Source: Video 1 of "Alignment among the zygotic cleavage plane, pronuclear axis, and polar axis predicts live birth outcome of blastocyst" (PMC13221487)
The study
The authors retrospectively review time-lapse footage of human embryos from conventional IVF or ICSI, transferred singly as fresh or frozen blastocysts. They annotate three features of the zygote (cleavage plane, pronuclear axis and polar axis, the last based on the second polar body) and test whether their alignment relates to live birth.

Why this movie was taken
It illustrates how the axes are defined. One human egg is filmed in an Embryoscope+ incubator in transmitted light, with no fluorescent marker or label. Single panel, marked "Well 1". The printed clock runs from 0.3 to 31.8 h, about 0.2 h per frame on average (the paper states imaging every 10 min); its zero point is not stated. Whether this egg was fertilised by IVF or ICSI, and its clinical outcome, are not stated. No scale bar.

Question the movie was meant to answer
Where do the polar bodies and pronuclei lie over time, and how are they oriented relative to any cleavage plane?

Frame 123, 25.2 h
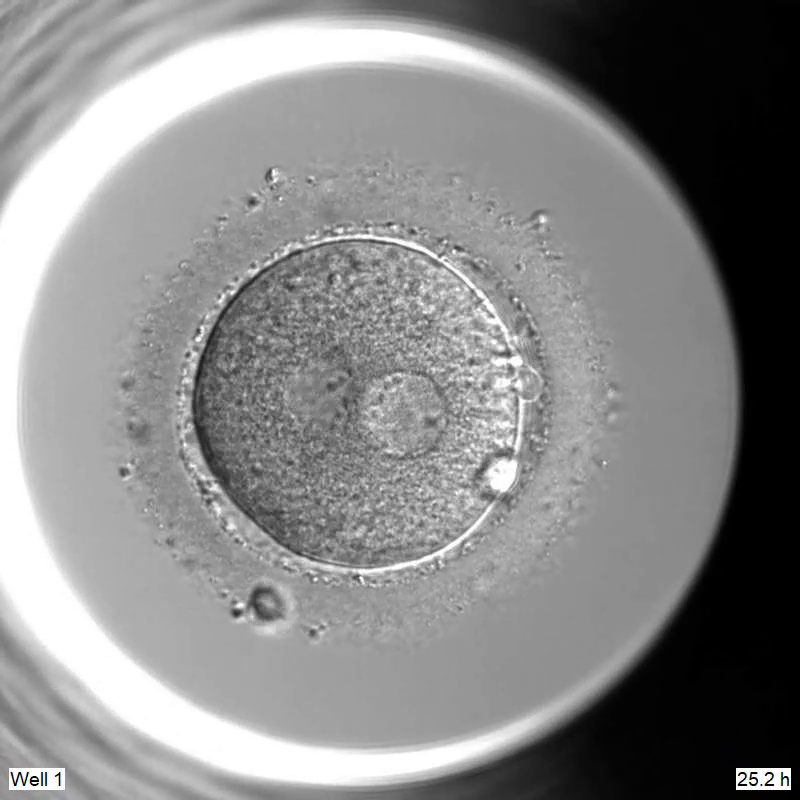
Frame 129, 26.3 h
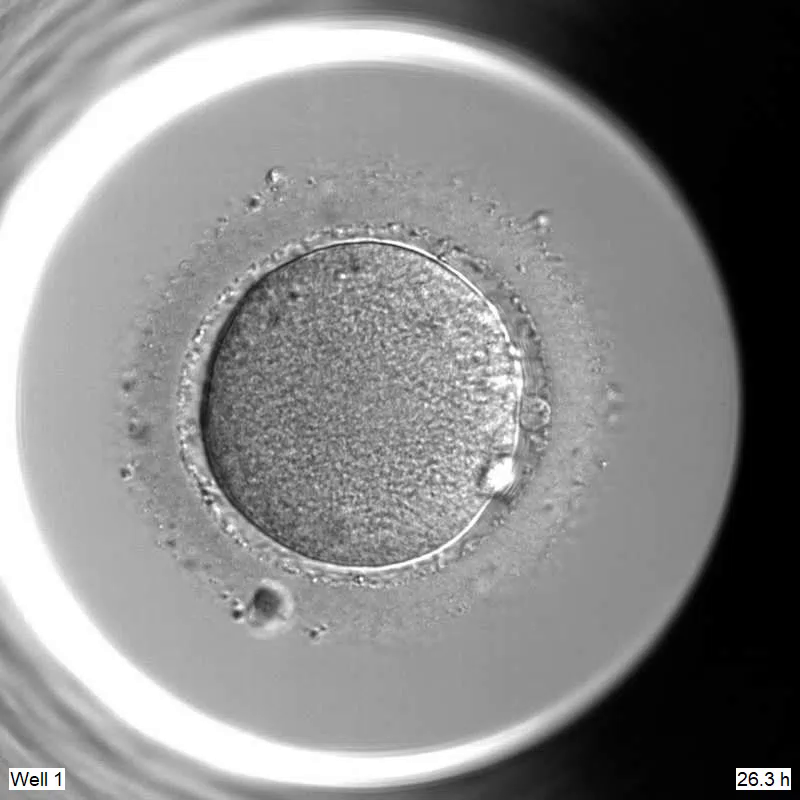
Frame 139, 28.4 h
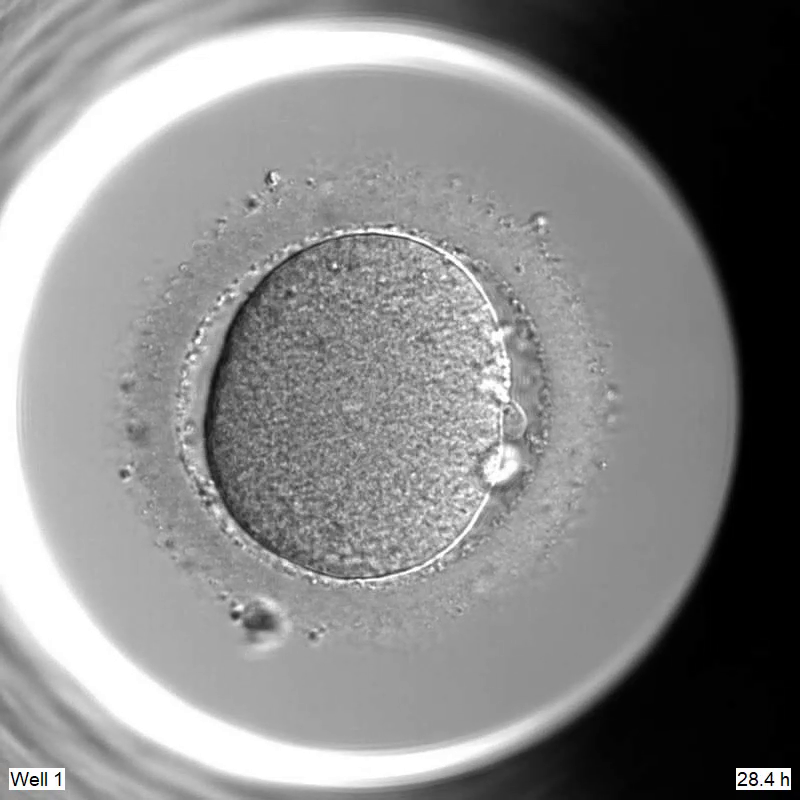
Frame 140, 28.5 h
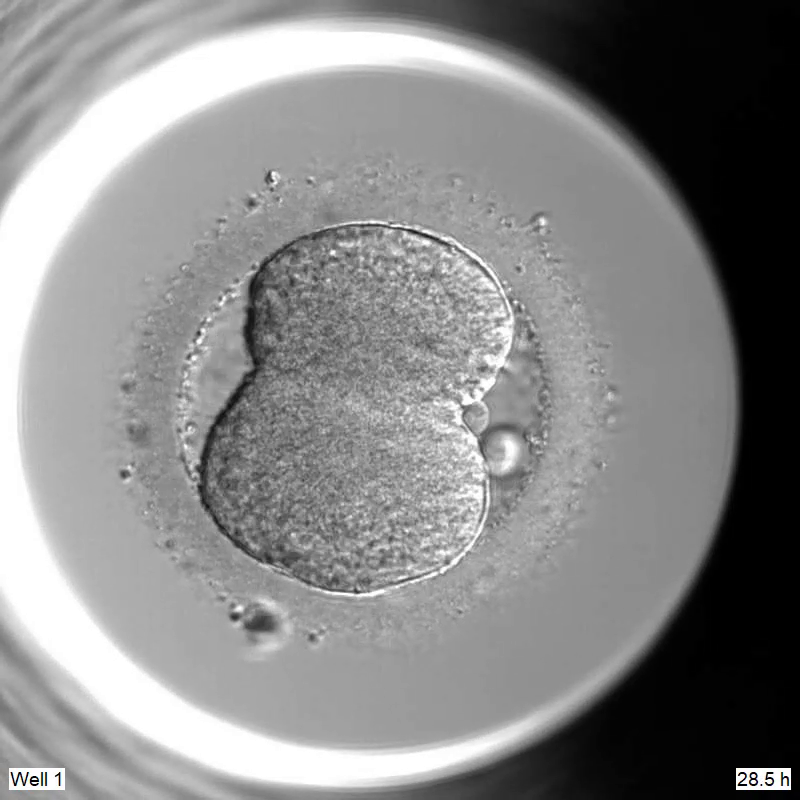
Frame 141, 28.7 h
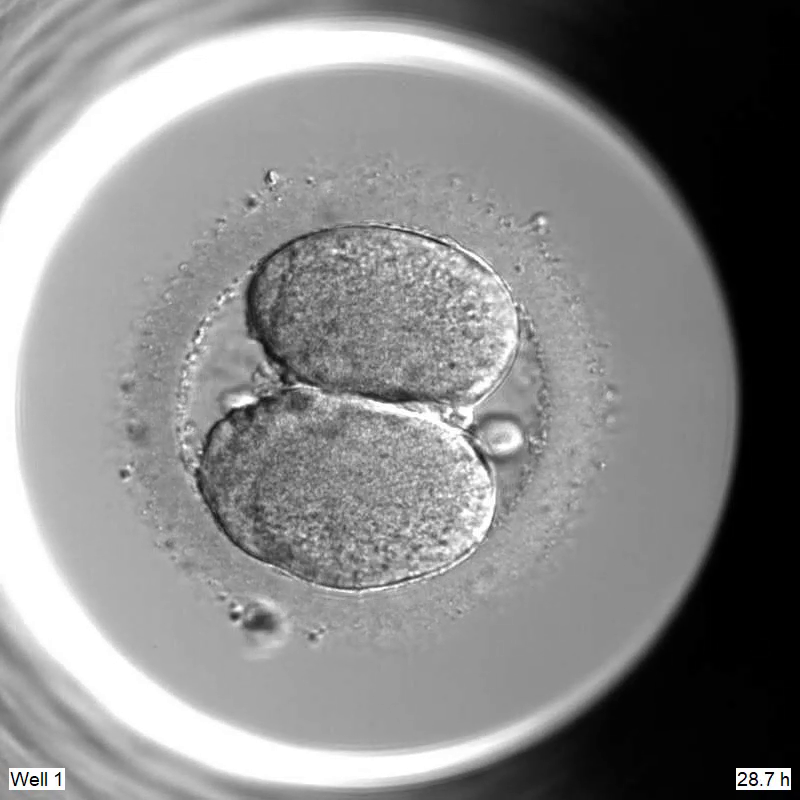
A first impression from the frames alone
The vesicle and compact polar body converge on the future furrow before it forms. Seen: around 25 h the clear vesicle and the compact body are clearly apart along the egg's edge. After envelope breakdown (by 26.3 h) the vesicle sits closer to the compact body. By 28.4 h the two are closer still, with the compact body shifting slightly the other way. The furrow then enters between or beside them at 28.5 h. By eye, their spacing roughly halves. Established: in other dividing cells, cortical flow carries surface material toward the equator. Inference: the polar bodies may act as natural beads reporting an equator-directed flow that starts well before visible ingression. If so, agreement between polar bodies and cleavage plane would be partly produced during mitosis rather than inherited from meiosis, which matters for the study's polar axis. The main caution is that the vesicle at 26.3 h may be a different bleb from the one at 25.2 h.

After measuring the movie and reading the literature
Second polar body slides before first egg division
In one human egg (1 of 1 seen dividing) the second polar body slid along the surface and halved its distance to the first polar body before the first division, but most of the slide came before the nuclear envelopes faded and surface marks farther away did not stream toward the future furrow, so it looks like the crawling already described for polar bodies.

First, what could not be tested: a second zygote (the other movie, as decoded, shows no division), other focal planes, and any marker of the cell cortex. Everything below is 1 of 1 egg.

The clear vesicle and the compact polar body do draw together before first cleavage. With frames aligned on the zona and the surface unwrapped, the vesicle is one unbroken object in all 22 frames from 24.2 to 28.4 h. The gap falls from 36 degrees at 24.8 h to 18 at 28.4 h. The vesicle does most of it; the compact body moves 3.6 degrees.

The timing and surroundings do not fit an equator-directed flow in mitosis. By 26.0 h, with both pronuclei still visible, 10.5 of 18 degrees are already closed. From 27.4 to 27.9 h the gap does not shrink. While the vesicle slid, the cortex above it shifted slightly away from the future furrow. In mitosis a granule above the furrow stayed near -33 degrees until 27.9 h, and sector shifts show no approach from both sides. The vesicle also goes past the furrow angle, and hours earlier it had moved the opposite way.

Several measurements go against a simple crawling account. Bright material at the vesicle's base shifts partly with it, so a local drift of the surface patch beneath it remains possible. The vesicle comes to rest near the later furrow, 2.5 h early. The compact body moves the way a convergent flow would move it, although a small whole-egg rotation could give most of that. The late inward flow at 28.2-28.4 h rests on one granule in two frames, and neighbouring sectors disagree. Lower-side texture is weak, so slow flow is not excluded.

I infer that the vesicle is the second polar body and that it slides and reshapes mainly by itself, with furrow sweep added at 28.5-28.7 h. That cause is untested.

Each part has a precedent. In human zygotes 120 of 282 second polar bodies were amoeboid, 'extending and crawling'. In macaque and baboon zygotes membrane flow was reported to carry polar bodies and beads into the furrow, and in mouse the polar body base moves with the surface into the groove. The source paper does not track this movement. It defines the polar axis by extrusion site or female pronucleus, so late sliding does not directly bias its score; its figures and tables add nothing. What is left as new is one egg's angle record.

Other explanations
1. Equator-directed cortical flow starting well before ingression (first reader), about 10%. For: the vesicle is near the furrow site 2.5 h ahead; the compact body shifts 3.6 deg the other way. Against: most of the approach precedes mitosis; cortex above shifts slightly away, not toward; reversal and overshoot.
2. Local drift of the surface patch carrying the polar body, about 15%. For: beads at its base shift with it. Against: sectors starting 10-15 deg away do not follow.
3. Late furrow-directed flow at 28.2-28.5 h: about 65% real, but a small part of the convergence. For: one granule -33 to -26.5 deg, both bodies carried in at f140-141. Against: 2 frames, shape change, and neighbouring sectors disagree.
4. Egg rotation: at most 2-3 deg, perhaps most of the compact body's shift; it cannot give the vesicle's 10.5 deg while the compact body stays at 28-29.
5. Different bleb, or frame drift: excluded.
6. Focus or tilt: about 10% as a partial contributor; not testable.
7. Coupling to the pronuclei: the pronuclear axis turned from about 18 deg (f116) to 10 deg (f127) as the vesicle approached it; hand-read, one egg, cannot be told from coincidence.

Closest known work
Nearest for the behaviour: PMC11989818 (opened; human zygotes): 120 of 282 second polar bodies amoeboid, 'extending and crawling', between extrusion and first cleavage. Same species, stage and behaviour; no angle to the furrow.
Nearest for the reader's conclusion: PMC6814755 (opened; macaque and baboon ICSI zygotes): membrane flow drives polar bodies and surface beads into the furrow, with 'slight membrane flow' before furrowing in one zygote. Same end state; differs in species and in having no measured long pre-mitotic approach.
PMC8713988 (opened; mouse): the base of the second polar body moves with surface components into the deepening furrow; inflow precedes the indent, on a minutes scale. It cites Bauer 2008, not opened.
PMC11741683 (opened): the second polar body can be displaced, so it marks the animal pole poorly.
PMC5062000 (opened): nothing relevant in the passages searched.
Left as new: only the angle-against-time record in one egg.

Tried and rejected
Replacement by another bleb: rejected. Frame drift: rejected. Rotation as the whole cause: rejected. Two-sided cortical flow before 28.2 h: not found with inner texture or with a membrane-following layer. Limits: the 3-degree control was a synthetic shift of one frame with added noise, so it does not test loss of texture over 10 min; several correlations are weak; two sectors (-60..-40 and 40..70) give erratic or smooth-edge readings; slow flow of about 1 deg/h is not excluded. My earlier wording that nearby marks stayed put was too wide: material at the vesicle's base does shift. Repeat in ESM2: not possible. Mouse Bauer paper: not found in the open set.

